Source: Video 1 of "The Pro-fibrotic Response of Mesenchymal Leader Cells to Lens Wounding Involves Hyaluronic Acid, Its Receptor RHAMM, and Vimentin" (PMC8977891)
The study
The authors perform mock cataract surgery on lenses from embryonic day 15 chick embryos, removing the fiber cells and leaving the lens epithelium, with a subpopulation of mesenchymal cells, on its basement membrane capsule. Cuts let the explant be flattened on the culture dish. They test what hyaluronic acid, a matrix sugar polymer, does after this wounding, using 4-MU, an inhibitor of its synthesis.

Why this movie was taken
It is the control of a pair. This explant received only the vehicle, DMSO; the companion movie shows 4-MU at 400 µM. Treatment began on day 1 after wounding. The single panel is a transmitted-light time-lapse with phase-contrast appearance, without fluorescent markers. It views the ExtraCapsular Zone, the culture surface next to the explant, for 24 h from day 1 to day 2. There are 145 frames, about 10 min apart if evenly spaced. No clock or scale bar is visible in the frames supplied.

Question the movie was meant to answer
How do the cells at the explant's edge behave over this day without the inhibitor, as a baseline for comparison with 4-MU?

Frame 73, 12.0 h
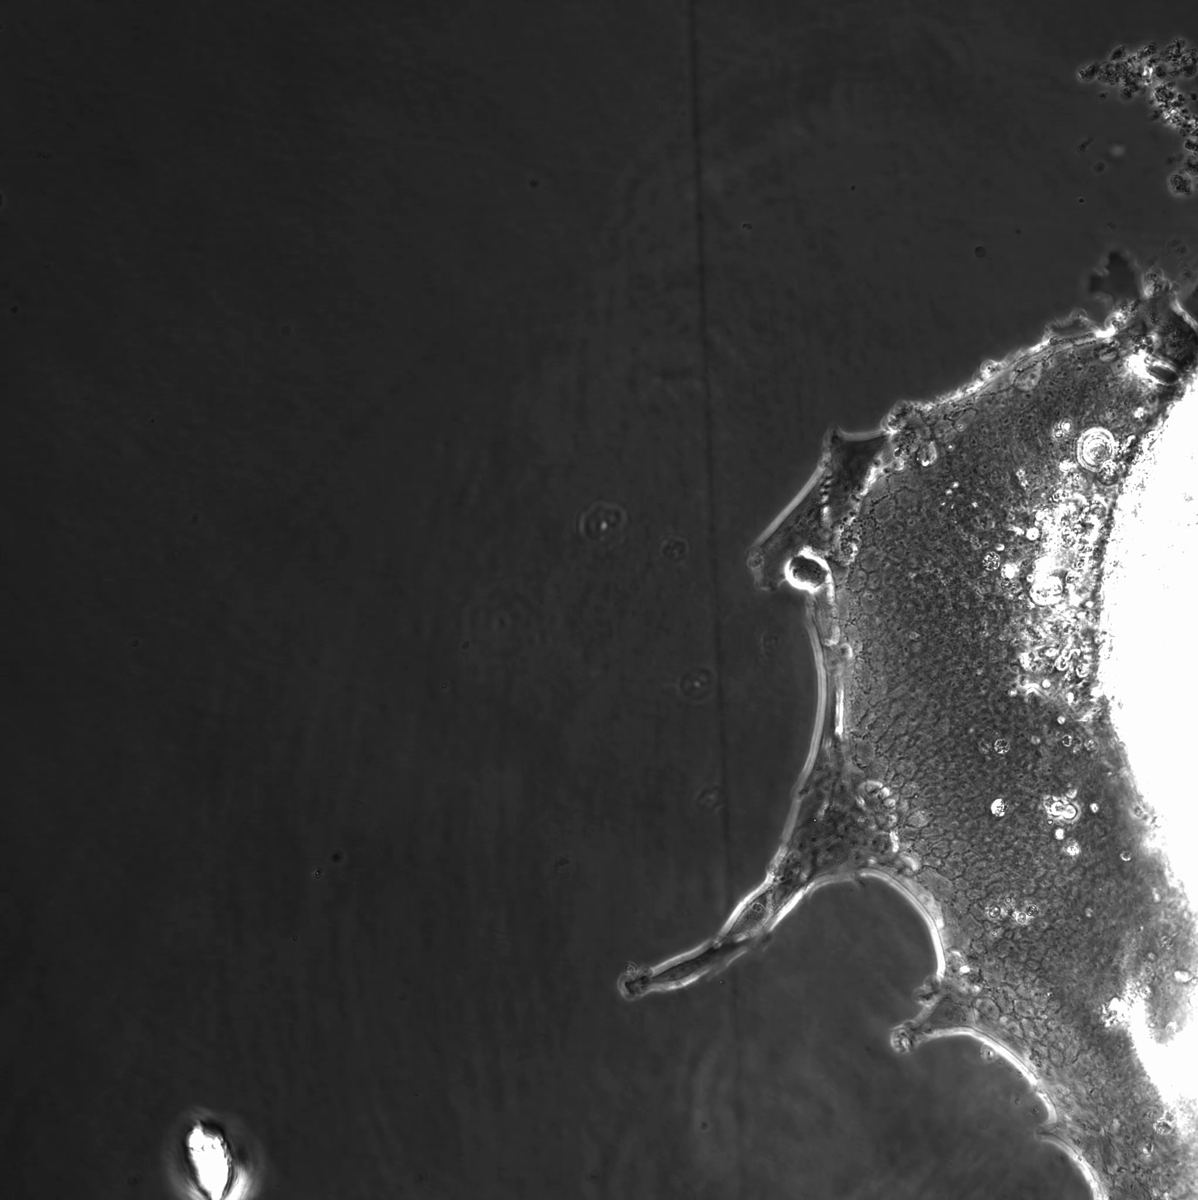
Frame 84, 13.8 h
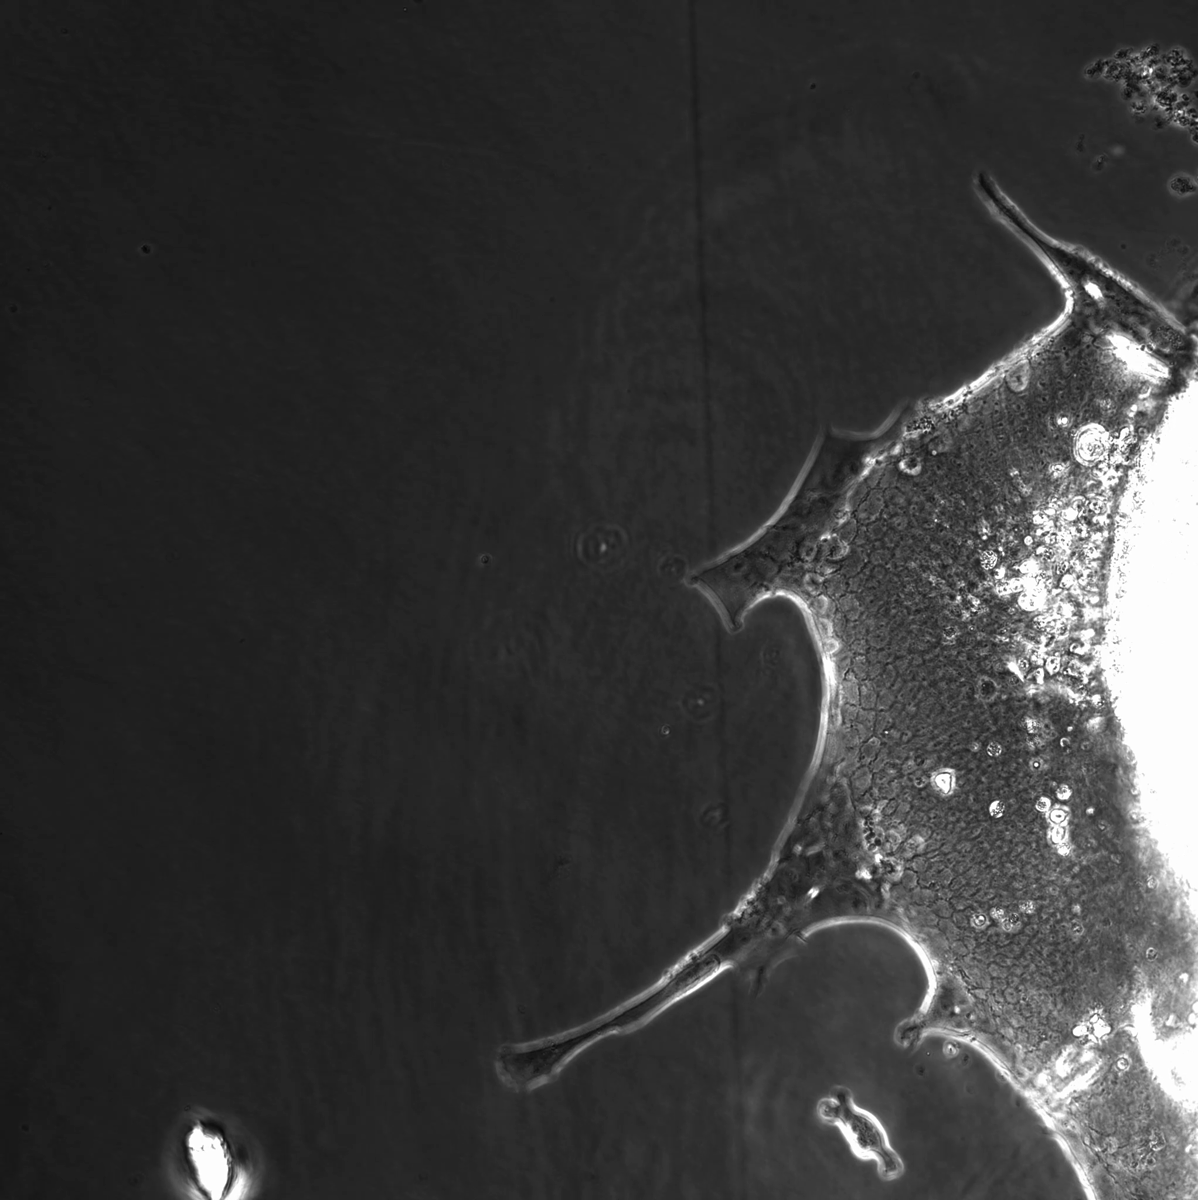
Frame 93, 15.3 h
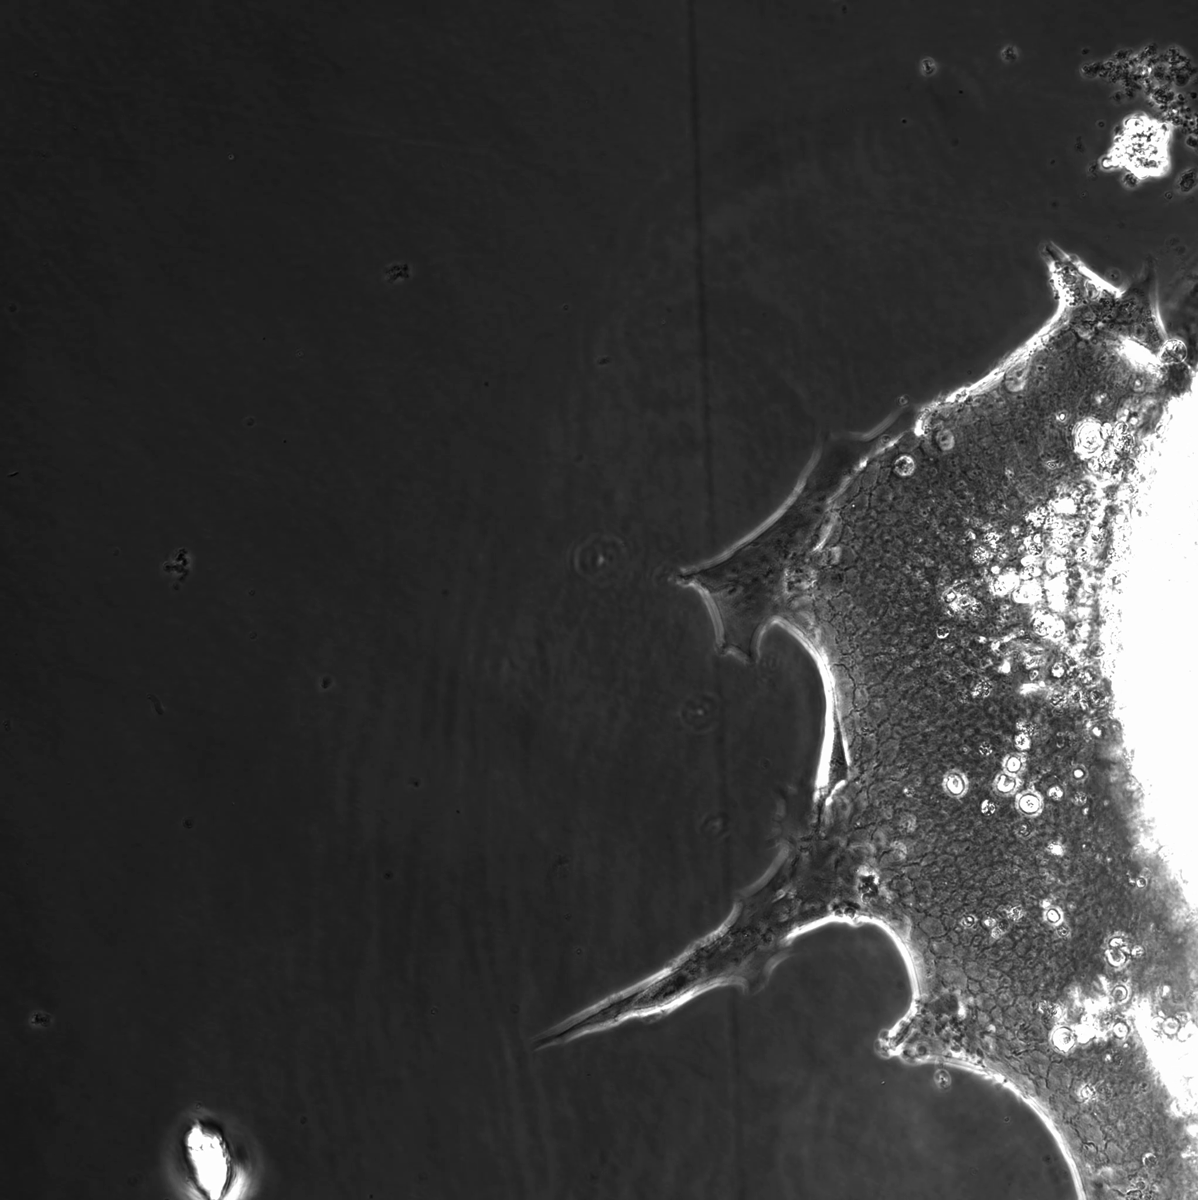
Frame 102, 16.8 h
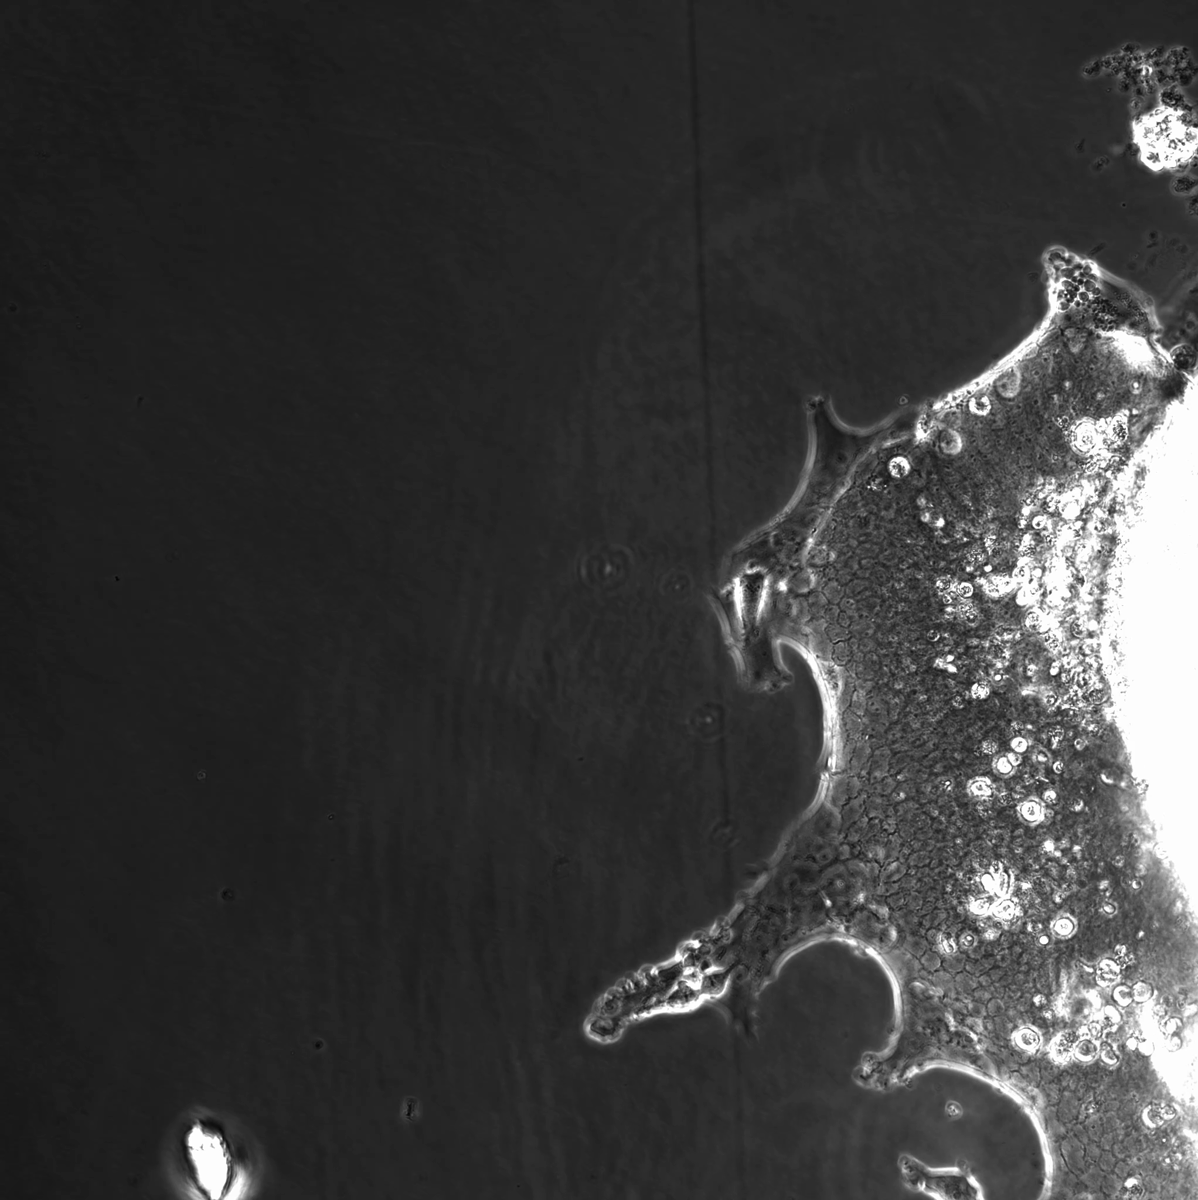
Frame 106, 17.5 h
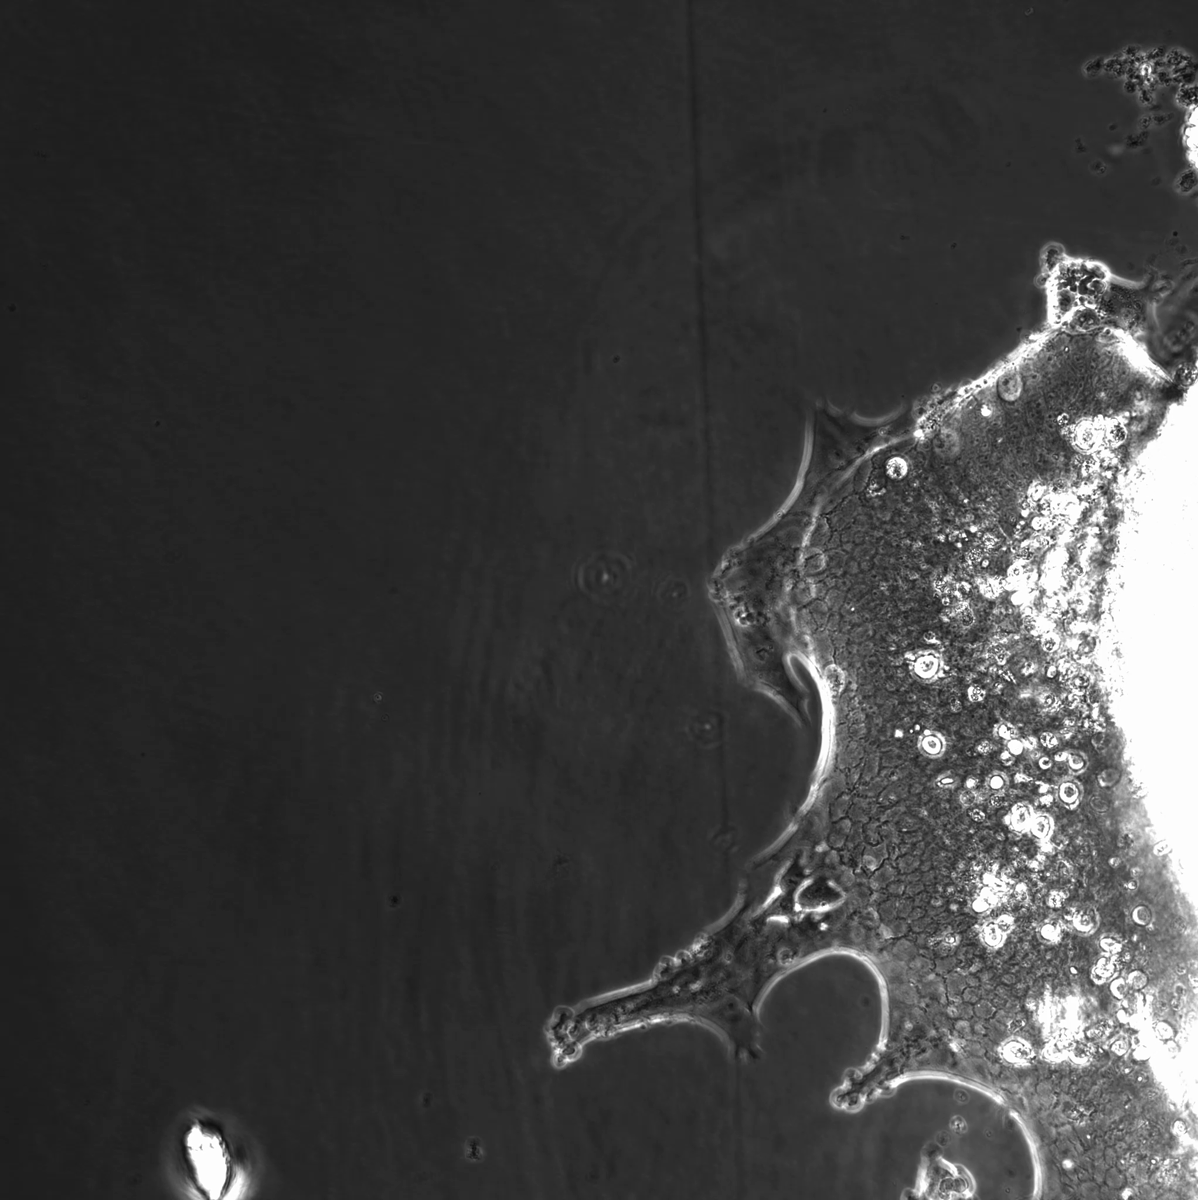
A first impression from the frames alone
A second population of round, refractile bodies builds up on the sheet, and its outer limit advances faster than the margin beneath. Seen: a few round bodies are present at 12-13 h, dozens by about 20 h, many as pairs or short chains. Their outer limit moves toward the margin. From the contact sheets, between about 15 and 24 h it shifts roughly two to three times as far as the rim of the large bay beside it. A band of cobblestone cells next to the margin stays almost free of them, and polygonal outlines remain visible around and between them. Inference: simple carriage by the spreading sheet does not easily explain this. Options are cells leaving the explant and moving over the epithelium, a wave of extrusion or death spreading outward, divisions, or settled material. The background mentions mesenchymal cells but no such layer. If these are living cells, part of the wound response travels on top of the sheet.

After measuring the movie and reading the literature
Lens epithelial cells may round up in place
In one lens wound culture, round bright bodies build up on the cell sheet; nine were caught popping up abruptly inside intact sheet, which looks like cells being squeezed out or dying, but where most of the others come from, and what they are, could not be determined.

What is missing comes first: no z-stack, death marker or cell label covers this zone, so the origin and identity of the bodies cannot be proved from the film.

The build-up is real. The mean number of large refractile bodies detected per frame rises from 2.5 in the second quarter to 19.5 in the last. Their outer limit moves toward the margin, but beats the rim by the claimed margin in only one of three row bands (2.6, 1.4 and 0.8 times). It does outpace the sheet beneath, by about two to five times on approximate tracking.

How does it advance? Nine of 68 candidate new tracks are clean: intact cobblestone, then a body within 10-20 minutes, 39-167 px from any other. Five of the nine begin small, budding or beside small bright spots. From frame 73 the same detector found nine clean births deep in the sheet, none in the outer band (about three expected) and none on six times as much bare dish, which argues against settling. The other 59 candidates began near bright material. At the outer front 6 of 19 newcomers were clean, so in-place appearance happens ahead of the front, but its share is unknown.

Movement is less clear-cut than an overall average suggests. Across 27 tracks the outward excess over the sheet is about zero. After frame 73, however, 8 of 21 move outward faster than 5 px per hour and 5 of 21 inward, and the interval for the median (6.9 outward to 3.4 inward) leaves room for modest drift. Some bodies therefore wander over the sheet; a common outward stream is not shown.

The best reading, at about 60%, is cells rounding up out of the sheet, live or dying. About three of nine end among granules, two were still intact when tracking broke and four could not be scored. Shed cells, immune cells, outward travel and division remain. No graded texture spacing points to crowding.

In the 4-MU film a granular layer spreads with little margin advance, but clean births were 0 against 13; blur, a smaller zone and one explant per arm prevent any drug claim.

The paper shows similar bodies, unlabelled, in Figure 1C; Figures 9 and 10 and the supplements do not explain them. Refractile rounding and detachment of lens cells (PMC2408773) and extrusion from crowded sheets (PMC12571905) are known. What is left is a small case: nine abrupt appearances inside one expanding sheet. Z-stacks with caspase, CD45 and nuclear labels would test it.

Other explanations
1. Loose cells shed from the tall explant, rolling or settling between frames: about 14%. For: 10-min gaps, jitter, 59 of 68 unclassified starts. Against: small or budding precursors in 5 of 9 births, no lasting dish arrivals.
2. Mesenchymal or resident immune cells surfacing from within or under the sheet: about 12%. For: shape change, wandering; the paper says such cells sit among the epithelium. Against: granular ends in about 3 of 9. No marker.
3. A separate population moving outward over the epithelium, the reader's headline: about 8%. For: 8 of 21 late tracks outward above 5 px/h, and the late interval (-6.9 to +3.4) does not firmly exclude a modest drift. Against: median near zero; at the very front the median is inward, +3.4 px/h, n=9, interval -17 to +11, so weak.
4. Division rounding: about 5%. For: pairs such as frame 140. Against: tracks lasting up to 3.8 h among clean births.
5. Sheet carriage alone or an optical artefact: about 1%. Carriage exists but is too slow.

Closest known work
PMC2408773 (opened at passages), the nearest: rat lens explants whose cells round up, become highly refractile, bleb and detach, under L-NAME, TGF-beta or in sparse control cultures. Same: appearance in lens epithelium. Different: loss there is chiefly beside denuded capsule.
PMC12571905 (opened at passages): live extrusion from crowded MDCK sheets in phase time-lapse. Same: abrupt exit from a sheet. Different: not lens, mechanism tested.
PMC11378474 (abstract only): review of live extrusion under compression in migrating sheets.
PMC8977891 (source, opened): Figure 1C, similar bodies, no comment.
Left as new: only the timing and place of nine abrupt appearances inside a continuous chick follower sheet.

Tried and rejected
First automated front and rim measure (three outermost bodies) was unreliable and replaced. Texture spacing as a crowding test: no graded trend. 4-MU versus DMSO births: no drug effect claimed. My earlier statements that travel was near-excluded and that bodies generally break up did not survive the split by time, front position and fate. One script returned nothing and was rerun. Searches found no direct report in chick lens explants; the open corpus is incomplete.

